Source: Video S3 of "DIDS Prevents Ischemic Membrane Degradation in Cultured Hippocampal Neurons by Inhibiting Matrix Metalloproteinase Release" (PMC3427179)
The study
The authors expose cultured HT22 mouse hippocampal neurons to an "ischemic solution" (IS), which mimics the fluid around cells near a stroke core (high potassium, low sodium and calcium, low glucose, added glutamate, pH 6.5, 1.5% O2, 15% CO2). They test how DIDS, an anion channel blocker, affects the cells' attachment, their plasma membranes and their matrix metalloproteinases.

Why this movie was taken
It is the IS + 400 µM DIDS condition in a set of three time-lapse videos; the others show normal growth medium and IS alone. Single panel, differential interference contrast (DIC) in grey, no fluorescent marker, cells on a glass-bottom plate at 37°C, spinning disk confocal microscope. One image every 5 min, 269 frames. The caption says 24 h; the red printed clock runs from 00:00:00 to about 22:20 (h:min). Playback is given as 10 frames/s. Scale bar 180 µm.

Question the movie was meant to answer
What happens to the shape, processes and attachment of neurons over about a day in ischemic solution with DIDS, and when?

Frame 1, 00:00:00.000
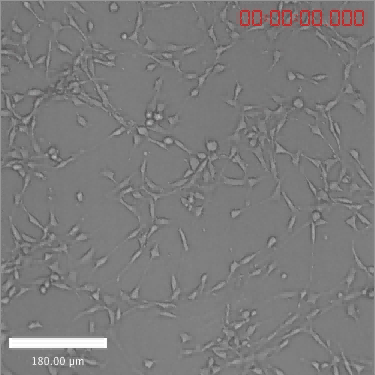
HT22 cells are an immortalised, dividing mouse hippocampal line. Integrin adhesions tie their actin cytoskeleton to matrix on the glass, while actin and microtubules hold out their processes, so a flat, elongated cell is one whose adhesion and cytoskeletal tension are intact. Ischemic solution strains this in several ways: high potassium depolarises the membrane and favours chloride entry with water, low oxygen and glucose limit ATP for ion pumping, and low calcium and acidity can weaken adhesion. In HT22 cells glutamate is known to act mainly by blocking cystine uptake and depleting glutathione, rather than through NMDA receptors. Matrix metalloproteinases could also cut the cells' anchorage. DIDS blocks many chloride channels and also bicarbonate transporters, so the test is whether it alters swelling, membrane failure or detachment.

At clock zero the culture is still largely attached. Most cells are spindle-shaped or triangular, and many extend thin processes that join neighbours into cords around open spaces; one process in the close-up spans a wide cell-free gap. A minority are round and bright, singly or in small clusters, and these may be dividing, loosely attached or already dying. DIC alone cannot tell which, nor show membrane integrity, so this is the baseline for later rounding, retraction or loss.

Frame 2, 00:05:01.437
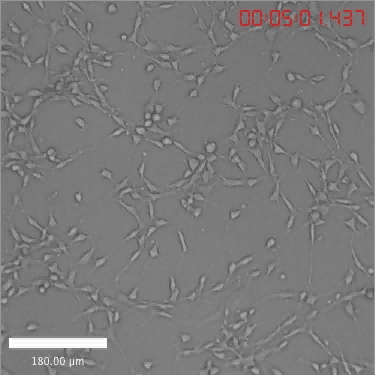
Within about five minutes, many cells have pulled in their thin processes while their bodies stay anchored in place. Several isolated cells that sent long processes across open ground now have blunt or nearly bare bodies, and one tailed cell below the close-up's large gap has become a compact polygon. A slight focus change could hide the faintest processes, but it would not shorten the cell bodies too.

Retraction this fast suggests that weak tip adhesions are giving way under existing actomyosin tension, perhaps with depolarisation-driven Rho signalling. Low calcium and acidity alone are unlikely to explain it, because in the companion movie of ischemic solution without DIDS most cells stay spindle-shaped and networked far longer than this. DIDS, alone or together with that solution, is the likelier trigger, although different handling of the plates could contribute. Glutathione depletion or matrix digestion by metalloproteinases would be expected to act more slowly.

The response is uneven: the multicellular cords persist, as do some long processes, including one still crossing a wide gap, perhaps because their contacts are stronger. No clear wave of detachment or general ballooning is visible, so attachment is largely intact.

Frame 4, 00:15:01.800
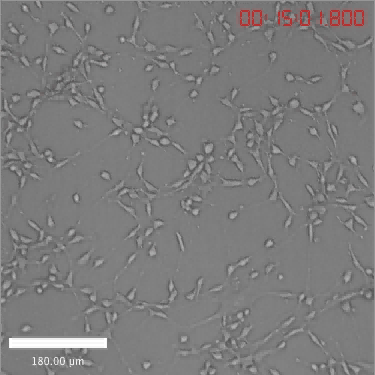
The cells keep contracting, and the retraction now reaches the cords, which looked resistant at five minutes. Along the cord bordering the large open space in the close-up, neighbours that lay end to end shorten into separate spindles and polygons. A gap opens by ten minutes and is wider at fifteen, with small beads and faint strands left between bodies that have barely moved.

Elsewhere, tapered processes thin into threads: the spindle cell that sent a long process toward the lower cord now ends bluntly above a faint, straight line. Such threads resemble retraction fibres, membrane tethers left when cytoplasm and cytoskeleton withdraw while distant contacts hold. This refines my earlier idea: actomyosin contraction or loss of microtubule support probably matters alongside tip release.

Detachment remains limited, and ballooning is not obvious. However, DIC outlines cannot separate contraction from modest swelling, so they cannot show whether DIDS is limiting chloride-driven volume gain.

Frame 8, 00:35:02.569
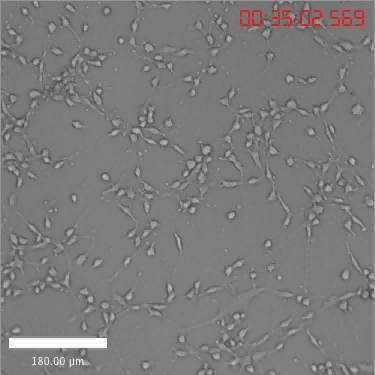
The cells are still contracting, but more slowly and by degrees: most bodies shorten and round up where they sit, while their remaining processes thin into threads. Around the open space in the close-up, the spindle cell on the lower edge draws in its tapered tip, leaving a faint, beaded strand toward the opposite cord. Crowded cells in the upper cord become more separate, compact bodies. In the lower left of the culture, a long-tailed spindle becomes a short oval, with part of its tail left behind as a thin streak.

The beads could be cytoplasm pinched into droplets as tense membrane tubes lose their actin and microtubule core, although local swelling could also produce them. The slowing probably means that the weakest peripheral contacts have already yielded, while adhesions beneath the bodies still balance contraction. Nearly all bodies keep their positions, and some spindles remain elongated, so this is loss of spreading rather than widespread detachment. Rounder outlines alone do not show death or membrane rupture.

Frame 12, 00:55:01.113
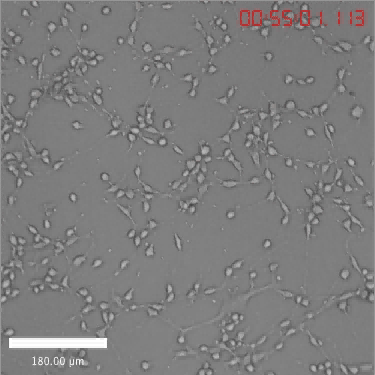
The contraction is slowing further, and the culture is approaching a partly rounded state in which adhesions beneath the bodies still hold. Along the cord slanting away from the dense cluster in the close-up, smooth connecting processes thin gradually into broken, beaded strands, while the cells at either end barely move. A trio below the centre of the culture loses its tapered ends and becomes compact.

The network is not simply collapsing, however. Near the base of the culture, a very flat, long process narrows into a sharper strand but still bridges distant cells, so some far contacts can bear tension. In the close-up, a thin spike becomes visible below a cell at the cord junction and remains. It could be a new actin-based protrusion, implying some remaining ATP and cytoskeletal control, or a retraction fibre exposed as its neighbour shrinks.

Most bodies remain in place, without obvious ballooning or mass detachment. The movie alone cannot attribute that persistence to DIDS.

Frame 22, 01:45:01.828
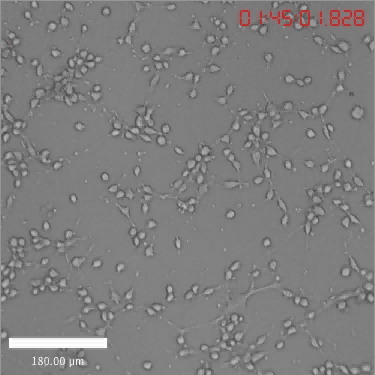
The cells continue the slow contraction, and it now draws in even the very flat cell near the base of the culture that bridged distant neighbours. Its long far arm narrows to a faint, broken strand while its cytoplasm gathers into a shorter, sharper branched form, still pulled out toward nearby cells. Those far contacts therefore delayed retraction rather than preventing it, probably yielding gradually as cortical tension outlasted peripheral adhesion or microtubule support.

In the close-up, the spindle cell that joined a small group by a tapered process becomes a separate oval, and the slanting cord is reduced further to beads and fragments between anchored bodies. The spike below the cord-junction cell also shrinks away, so it was not a lasting new process; its disappearance cannot distinguish protrusion from retraction fibre.

Most bodies stay in place. Rounding is thus outpacing detachment, suggesting that adhesion under the bodies persists, though viability and any role of DIDS remain unresolved.

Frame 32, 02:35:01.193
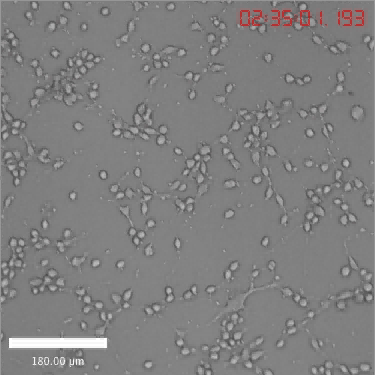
The cells have largely finished their fast shape change, and what remains is slow loss of their last processes while the bodies stay anchored. Holdouts are now shortening: the isolated spindle near the middle of the culture draws in its tapered end to become a blunt oval, and a cell in the upper right network loses its long upward spike. Near the base, the thin strand reaching from the flat branched cell toward a distant neighbour is no longer visible. That cell still keeps a broad sheet and forked arms, so its contacts hold better than most.

In the close-up, the slanting cord is reduced to scattered remnants, probably because its tethers broke or were resorbed, although focus makes the faintest ones come and go. A spindle beside the left-hand group remains elongated.

Few bodies have been lost, and outlines have not grown obviously. The cells' tension and their remaining adhesion are therefore probably near balance. That fits preserved attachment, but cannot show whether DIDS is responsible or whether the membranes are intact.

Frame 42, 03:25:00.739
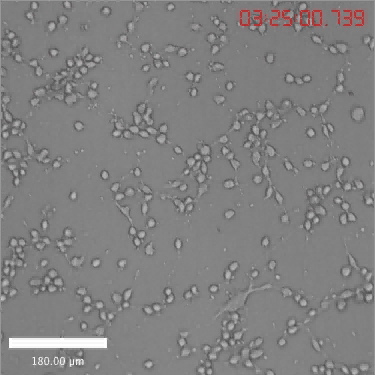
The first cells now fail outright, while nearly all bodies stay attached and the survivors lose their remaining links one at a time. Above the dense cluster, a lone round cell keeps its relief until about 02:45, then fades by 03:05 to a small core. By 03:25 a round cell in the upper right network is a pale disc around a bright spot. Both leave residue where they sat, which suggests death in place, with cytoplasm lost or swollen, rather than detachment; DIC cannot say whether this is apoptosis or necrosis.

Near the middle of the culture, the thin process that joined a small group to the cluster beside it no longer spans the gap, leaving a fragment on the cluster's side, and the tailed cell below the left-hand group in the close-up draws in its tail. This staggered timing fits local adhesion failure under sustained tension better than a new culture-wide contraction.

Shape change is not wholly one-way: a broad, triangular cell left of centre becomes a slender spindle, tapering toward the group above while keeping its lower process. It may have protruded anew, or simply narrowed between two surviving contacts. The flat branched cell near the base narrows and loses reach in its upper fork, yet stays spread.

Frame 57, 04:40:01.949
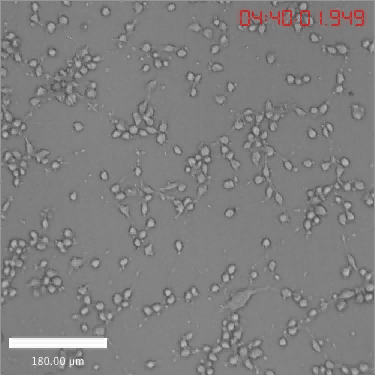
Cells keep failing singly, now including one inside a small group. Left of the culture's centre, a cell beside intact neighbours turns pale and grainy by about 03:45, is a ring by 04:05 and a faint remnant with a bright dot by 04:25, while its neighbours keep their relief. The pale disc in the upper right network breaks down to residue. A large, round cell at the far right turns granular and irregular, perhaps through blebbing or membrane failure, which DIC cannot distinguish. Different fates side by side suggest that each cell reaches its own limit, perhaps of ATP or glutathione.

The flat branched cell near the base, the most persistent spread cell so far, is also giving way: over about an hour its fork narrows and its lower arm draws in, leaving a shorter sheet with a faint strand to a neighbour. Left of centre, the slender spindle loses its lower process, so its earlier reshaping looks more like narrowing between two contacts than renewed growth.

Some cells still extend, though. In the close-up, the top cell of the right-hand group tapers toward a flat cell above, partly shortening again by the end. Near the middle, a strand again spans the gap I had called lost, so that break was not final. Residual actin-driven protrusion is likely, though re-tensioned tethers could look similar. Most bodies remain anchored.

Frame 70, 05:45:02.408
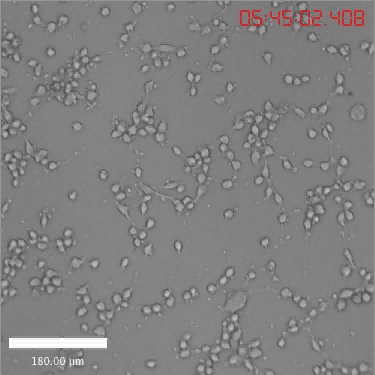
The flat branched cell near the base, the last broadly spread cell I had been following, loses its polarity. It pulls in its upper fork and shortens gradually into a broad oval, leaving a faint strand toward its neighbours. Its pale, low-relief body suggests it is still fairly flat, so its arms have yielded before the adhesion beneath it.

The large cell at the far right changes faster: its granular, irregular outline gives way within about 15 minutes to a smooth, pale, slightly larger disc. Blebs merging as the cell swells would explain this, as would a failing membrane, so DIDS may not prevent volume gain in every cell.

Other cells still reshape. In the close-up, the flat cell above the right-hand group gathers into a compact body tethered by a thread, while left of the culture's centre a spindle lengthens a tapered process toward the group below. That favours some residual protrusion, although tension could also stretch it. Most bodies remain anchored.

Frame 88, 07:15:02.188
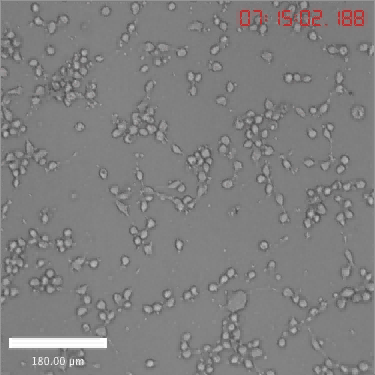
Individual cells keep failing outright, in place, while most of the culture stays anchored. An isolated round cell below the left-hand group in the close-up keeps its relief until about 05:55 and has lost nearly all of it by 06:05, leaving a faint remnant. Near the middle of the culture, another lone cell stays round for about an hour, then breaks into granular fragments. Both leave residue where they sat, which favours membrane rupture or fragmentation over simple detachment, though DIC cannot separate necrosis from late apoptosis. The pale disc at the far right shrinks slightly into a ring with a dark, structured centre, so its earlier expansion was not stable swelling; it may be collapsing after its membrane failed.

Elsewhere the slow retraction continues. A long spindle near the top shortens away from its neighbour, and the strand hanging below the right-hand group breaks into beads. The tapered process left of centre, which I took as possible protrusion, has withdrawn. DIDS therefore does not protect every cell.

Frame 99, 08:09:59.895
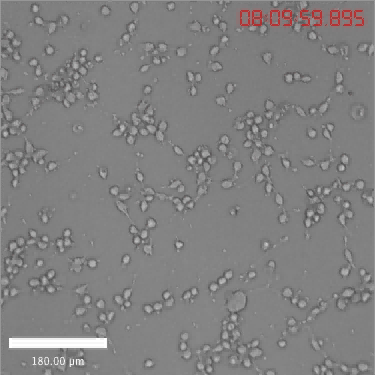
Cell death continues one cell at a time. In the close-up, the lone round cell below the dense cluster keeps its relief until about 07:35, pales into a low disc over the next five minutes, then shrinks by 07:50 to a small ring with a structured centre, leaving only faint residue. The far-right cell passed through the same disc and ring stages more slowly and is now a faint ghost. This shared sequence fits membrane failure with loss of cytoplasm, leaving an attached nucleus and cytoskeletal remnant, as in necrosis or late apoptosis; simple detachment would leave less behind.

Surviving cells still contract: the spindle tethered above the group to the right withdraws its stalk and becomes a separate round body. Yet the spindle left of the culture's centre again reaches toward the group below, so its earlier withdrawal was not final. Actin-driven regrowth is likely, though a re-tensioned tether is possible. Most bodies, including the broad oval near the base, remain anchored.

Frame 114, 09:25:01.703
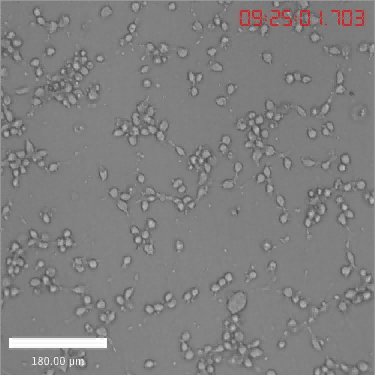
The survivors are still losing long contacts one at a time, and cells inside the clusters keep failing. At the lower left, a cell on the edge of the left-hand chain turns into a pale disc by about 08:25 and is barely visible by 08:50. In the small group beside it, one member is intact at 09:00 and pale by 09:15. The uppermost cell of the nearby cluster is grainy by 08:50 and a pale disc by 09:15. Their neighbours keep their relief, so death looks individual rather than passed between cells.

At the right, the tapered cell whose thread reached down to the row below is now a compact body beside its neighbour, with the link gone. In the close-up, the spindle hanging on a beaded strand rounds up beneath it. Left of centre, the spindle draws in most of its process again. Its repeated advance and retreat suggests that some actin-driven extension persists but is not stabilised by adhesion, although changing tether tension could look similar.

Rounding does not always lead straight to death. A lone round cell above the central group in the close-up elongates, shifts roughly a cell's width away from it, then rounds again with its relief retained; active shape change or weakened anchorage could explain this. Most bodies remain attached, including the broad oval near the base, so contact loss still outpaces detachment.

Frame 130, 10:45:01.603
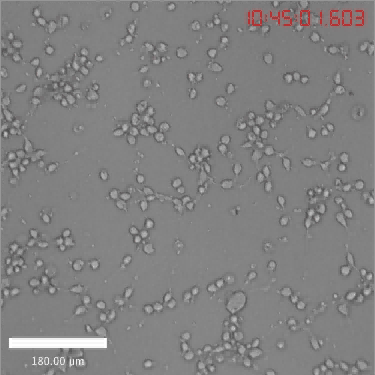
Outright cell failure continues, still scattered rather than spreading as a front. A lone cell below the central groups and a larger one near the top of the culture are full bodies at the start but pale, structured remnants by the end. In the close-up, the granular cell in the open space fades into low fragments, while the last cell in a row of three keeps its relief until about 10:30, then turns pale and grainy by 10:45. Residue remaining in place again favours membrane failure over detachment, probably as each cell exhausts its own ATP or antioxidant reserve; DIC cannot separate necrosis from late apoptosis.

Survivors keep losing contacts. The spindle above a round cell holds its stalk for about an hour, then withdraws between 10:30 and 10:45, an abrupt end that suggests release of a loaded tether. Yet two cells at the right taper downward into threads, through either tension or residual protrusion. Most bodies, including the broad oval, remain anchored.

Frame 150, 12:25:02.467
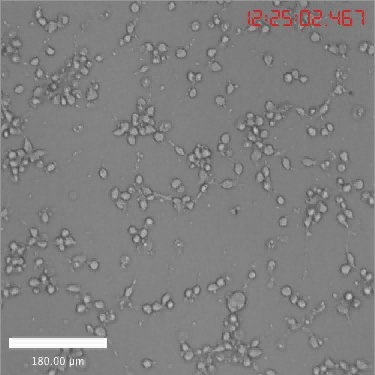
Cells keep dying singly rather than as a front. In the close-up, the pale cell below the group of four turns granular by 11:20, breaks up by 11:35 and leaves low residue with one compact bright body, while the four cells beside it keep their relief. The larger cell of a nearby pair becomes irregular by 11:00 and a flattened, granular remnant by 11:35, yet its partner stays round and smooth. A third, tapered cell also fragments between 11:20 and 11:35. Such different fates under the same solution suggest cell-by-cell differences in antioxidant or energy reserve. Granular break-up fits blebbing followed by membrane failure, though apoptotic fragmentation is possible.

Some survivors still change shape. A short spindle at the lower right of the close-up gains a tapered upward process by about 11:20 and keeps it for an hour, which favours residual actin-driven extension, although tension on an existing tether could also stretch it. Most bodies, including the broad oval, now rounder at its lower tip, remain anchored.

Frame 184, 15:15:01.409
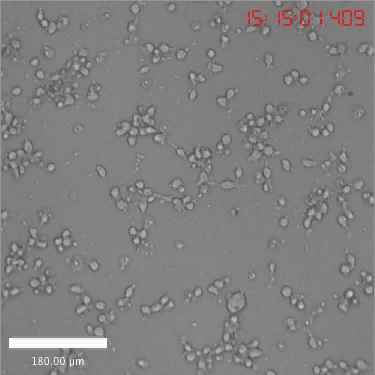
Death again takes cells inside the clusters as well as loners, and it still strikes one cell at a time. In the close-up, the uppermost cell of the left-hand cluster turns pale and grainy by 13:50 and fades to faint residue, while the cells touching it keep their relief. The left cell of a trio at the lower right becomes ragged beside two intact partners, and the group of four that outlived its neighbour loses its upper cell. Near the top of the culture, a lone round cell becomes a pale disc. Contact with neighbours therefore neither reliably protects a cell nor visibly spreads death, which fits individual exhaustion of antioxidant or energy reserves, probably ending in membrane failure.

The strand from the small group to the spindle below it breaks within half an hour, leaving a short stub. The neighbouring horizontal spindle keeps its threads and lengthens, and one trio survivor gains an upward spike late on, suggesting tension or some residual actin-driven extension. Most bodies, including the broad oval, remain anchored, so death in place still exceeds visible detachment.

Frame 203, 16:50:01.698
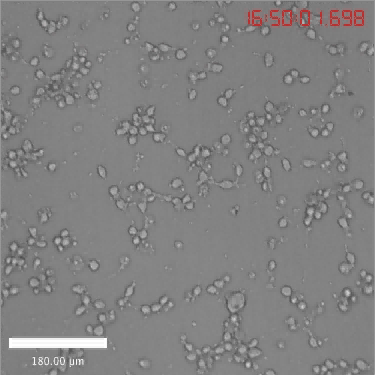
Death still picks off single cells, and it now takes one that had stayed elongated. In the close-up, the lone spindle below the upper-right group keeps its relief until about 15:30, is pale and rounded by 16:00, and ends as a faint disc with a structured centre. It passes almost straight from spindle to ghost, so prolonged rounding is not a required step before a cell collapses. Outside the close-up, a round cell at centre right also turns pale and grainy, as does one near the top of the culture, both in place.

Survivors still shift their contacts. At the upper right, the cell joined by a tapered process to the one below becomes ragged while its partner rounds up, and the link is lost. Yet the cell above the surviving trio sends a thin downward process, and a cell at the edge of the left-hand cluster briefly lengthens, then shortens. Residual actin-driven protrusion is likely, though tether tension could contribute. Most bodies, including the broad oval, remain anchored.

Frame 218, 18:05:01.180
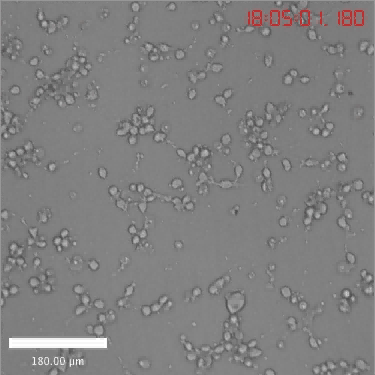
Collapse into pale remnants is still claiming single cells while their neighbours hold out. At the upper right of the close-up, a spiky, irregular cell keeps its outline until about 17:15, and by 17:30 is a pale disc with a structured centre. Loss of its last protrusions with sudden cytoplasmic loss or swelling would explain this, though the images do not show whether its membrane has opened. At the far right, the lower member of a touching pair becomes a faint ghost, yet its tapered partner keeps its relief and upward thread.

Some survivors can still reshape. The broad oval near the base, blunt for hours, tapers into a teardrop toward the cell below, while a triangular cell at the left has a longer, clearer upward process. In the close-up, the upright cell at the end of the horizontal spindle gains a thin upward extension by 18:05. Residual actin-driven protrusion is likely, though tension on old tethers could contribute. Most bodies remain anchored; the movie alone cannot credit DIDS.

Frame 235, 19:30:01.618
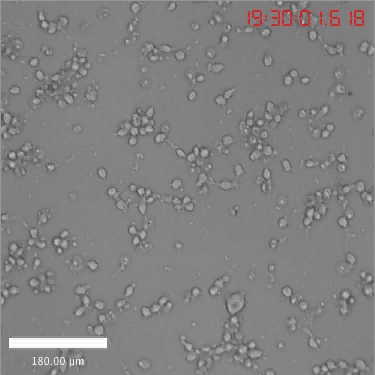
Collapse in place still takes one cell at a time. In the close-up, the cell at the left edge of the culture keeps its relief until about 18:50, pales over the next 25 minutes and remains only as a faint remnant. Near the top, one member of a small group also turns pale and grainy, yet the cell beside it lengthens into a spindle. Such different fates at such close range again fit individual loss of energy or antioxidant reserve.

Survivors are still trading contacts. The triangular cell at the left shortens while its upward process breaks into a fragment, and the thread rising from the tapered cell at the far right is no longer visible. Meanwhile, a clustered cell right of centre gains a sharper upward spike, and a round cell in the upper-middle pair tapers outward. Residual actin-driven protrusion is likely, though shifting tether tension could contribute. The broad cell near the base keeps its teardrop shape, and most bodies remain anchored.

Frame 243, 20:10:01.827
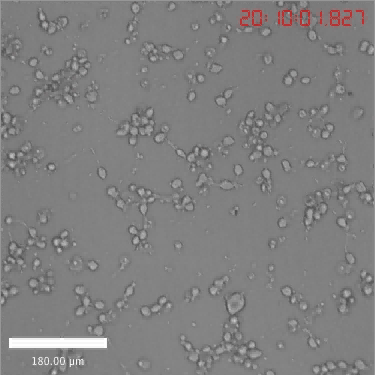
Long contacts are still being made visible and lost while the cell bodies hold their places, and no cell clearly lyses in the close-up. At its left edge, a small, indistinct body gains relief and becomes round by about 19:45, and strands then join it to the triangular cell and to a group below, persisting to 20:10. The triangular cell's broken process was therefore not a final loss. A surviving neighbour rounding up and tightening old tethers would explain this, though some actin-driven extension is possible.

A lone spindle beyond also shows a thin upward thread by 20:10, too fast and too late to tell growth from a tensed or refocused tether. At the far right, a thread again links the tapered cell upward, correcting my note that it had gone.

Elsewhere the cell above the horizontal spindle loses its link and rounds up, and a nearby cell withdraws its upward spike. Sub-body adhesion evidently still outlasts these peripheral contacts.

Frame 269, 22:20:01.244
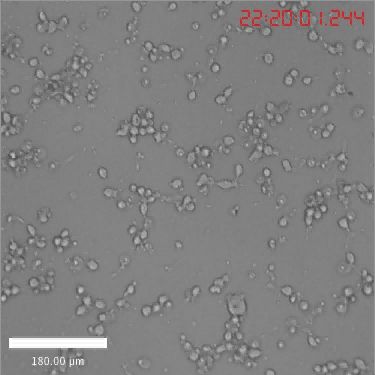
The culture ends as it has run for hours: cells fail singly while most bodies hold their places. In the close-up, the ragged, two-lobed cell below the row of three still holds together at 20:55, separates into lobes by 21:35 and ends as a faint remnant with one bright body, again fitting membrane failure or fragmentation in place. A round cell beside the left-hand clusters also fades to residue.

Survivors are still reshaping. The broad cell near the base keeps its teardrop until about 21:35, then loses its lower taper and becomes blunt and nearly square by 22:00, with two upper corners. Release of the lower contact while upper ones hold would explain this, though swelling could contribute. The cell above the horizontal spindle extends down to rejoin it, through residual protrusion or a re-tensioned tether, whereas the far-right thread nearly disappears.

Over the day, retraction came first, followed by staggered death, with limited visible detachment. About nine in ten bodies keep their position over an hour here, against roughly a quarter in the movie of ischemic solution alone, where rounded cells keep shifting. DIDS therefore probably holds cells still or stuck down, but stillness is not survival: in HT22 cells it is known to deplete ATP and trigger apoptotic markers (PMC3618322).

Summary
Integrin adhesions, actomyosin tension and microtubules together keep HT22 cells spread. Ischemic solution with DIDS upset this balance within minutes. At 00:00 most cells were spindles or triangles joined in cords. Processes were already retracting by 00:05, gaps opened in cords by 00:15, and beaded threads remained between shortening bodies at 00:35. By 01:45 most cells were compact and rounded but still in place. A very flat cell near the base kept branched arms longest, becoming a broad oval by 05:45. Cells began to fail singly from about 02:45, and by 04:25 one inside a small group had become a faint remnant beside intact neighbours. A large cell at the far right was granular by 04:40, a pale disc by 05:45 and a ring by 07:15. Losses then continued one by one, among loners and clustered cells alike, taking at least 40 of about 250 bodies followed. Some survivors still extended or regained contacts. At 22:20 many full-relief bodies stood among attached remnants.

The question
The movie answers it largely for shape and timing: most cells lose their processes and round up between 00:05 and 01:45 (compare 00:00 with 01:45), with holdouts following over several hours. Attachment lasts much longer, and many losses leave residue rather than empty glass. The companion movies sharpen this. In growth medium the cells stay spread and fill the field. In ischemic solution alone most are still spindle-shaped and networked at 01:45 and round up mainly by 07:15 to 09:25, so rounding is faster with DIDS, not prevented. Yet once rounded, about nine in ten bodies here keep their position over an hour, against roughly a quarter in ischemic solution alone. DIDS thus probably goes with firmer anchorage or with paralysed cells; there is one field per condition and no movie of DIDS alone. DIC cannot establish membrane integrity, metalloproteinase activity or viability. In related HT22 work, DIDS depleted ATP, induced apoptotic markers and did not protect against ischemic solution, although cells treated with DIDS excluded propidium iodide (PMC3618322). Still bodies may therefore be dying cells that remain stuck.

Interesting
1. Rounding comes within minutes with DIDS but over hours in ischemic solution alone. DIDS could do this by blocking bicarbonate transport and acidifying the cell, by cutting ATP, or by reacting with surface proteins, which might also pin the bodies. I am fairly sure of the difference between these fields; the cause is a guess. Filming DIDS alone, and a chloride blocker without isothiocyanate groups, with a pH sensor and an ATP sensor, would test it.

2. Dying cells often pass from full relief to a pale disc, then a ring-like remnant, sometimes within 15 minutes, and touching cells meet different fates, as in the small group by 04:25 and the trio by 15:15. Swelling and membrane rupture above persisting adhesions, timed by each cell's glutathione or ATP, could explain both. The sequence and scatter are clear; the mechanism is not. Annexin V, a cytosolic dye and redox sensors imaged together, with caspase or ferroptosis inhibitors, would test it; propidium iodide alone could mislead under DIDS.

3. Some rounded survivors lengthen or regain links hours later, such as the cell rejoining the horizontal spindle by 22:20. This could be residual actin protrusion or re-tensioned tethers; I am moderately confident of the reshaping. LifeAct and membrane-dye imaging, with late actin or myosin inhibition, would separate them.

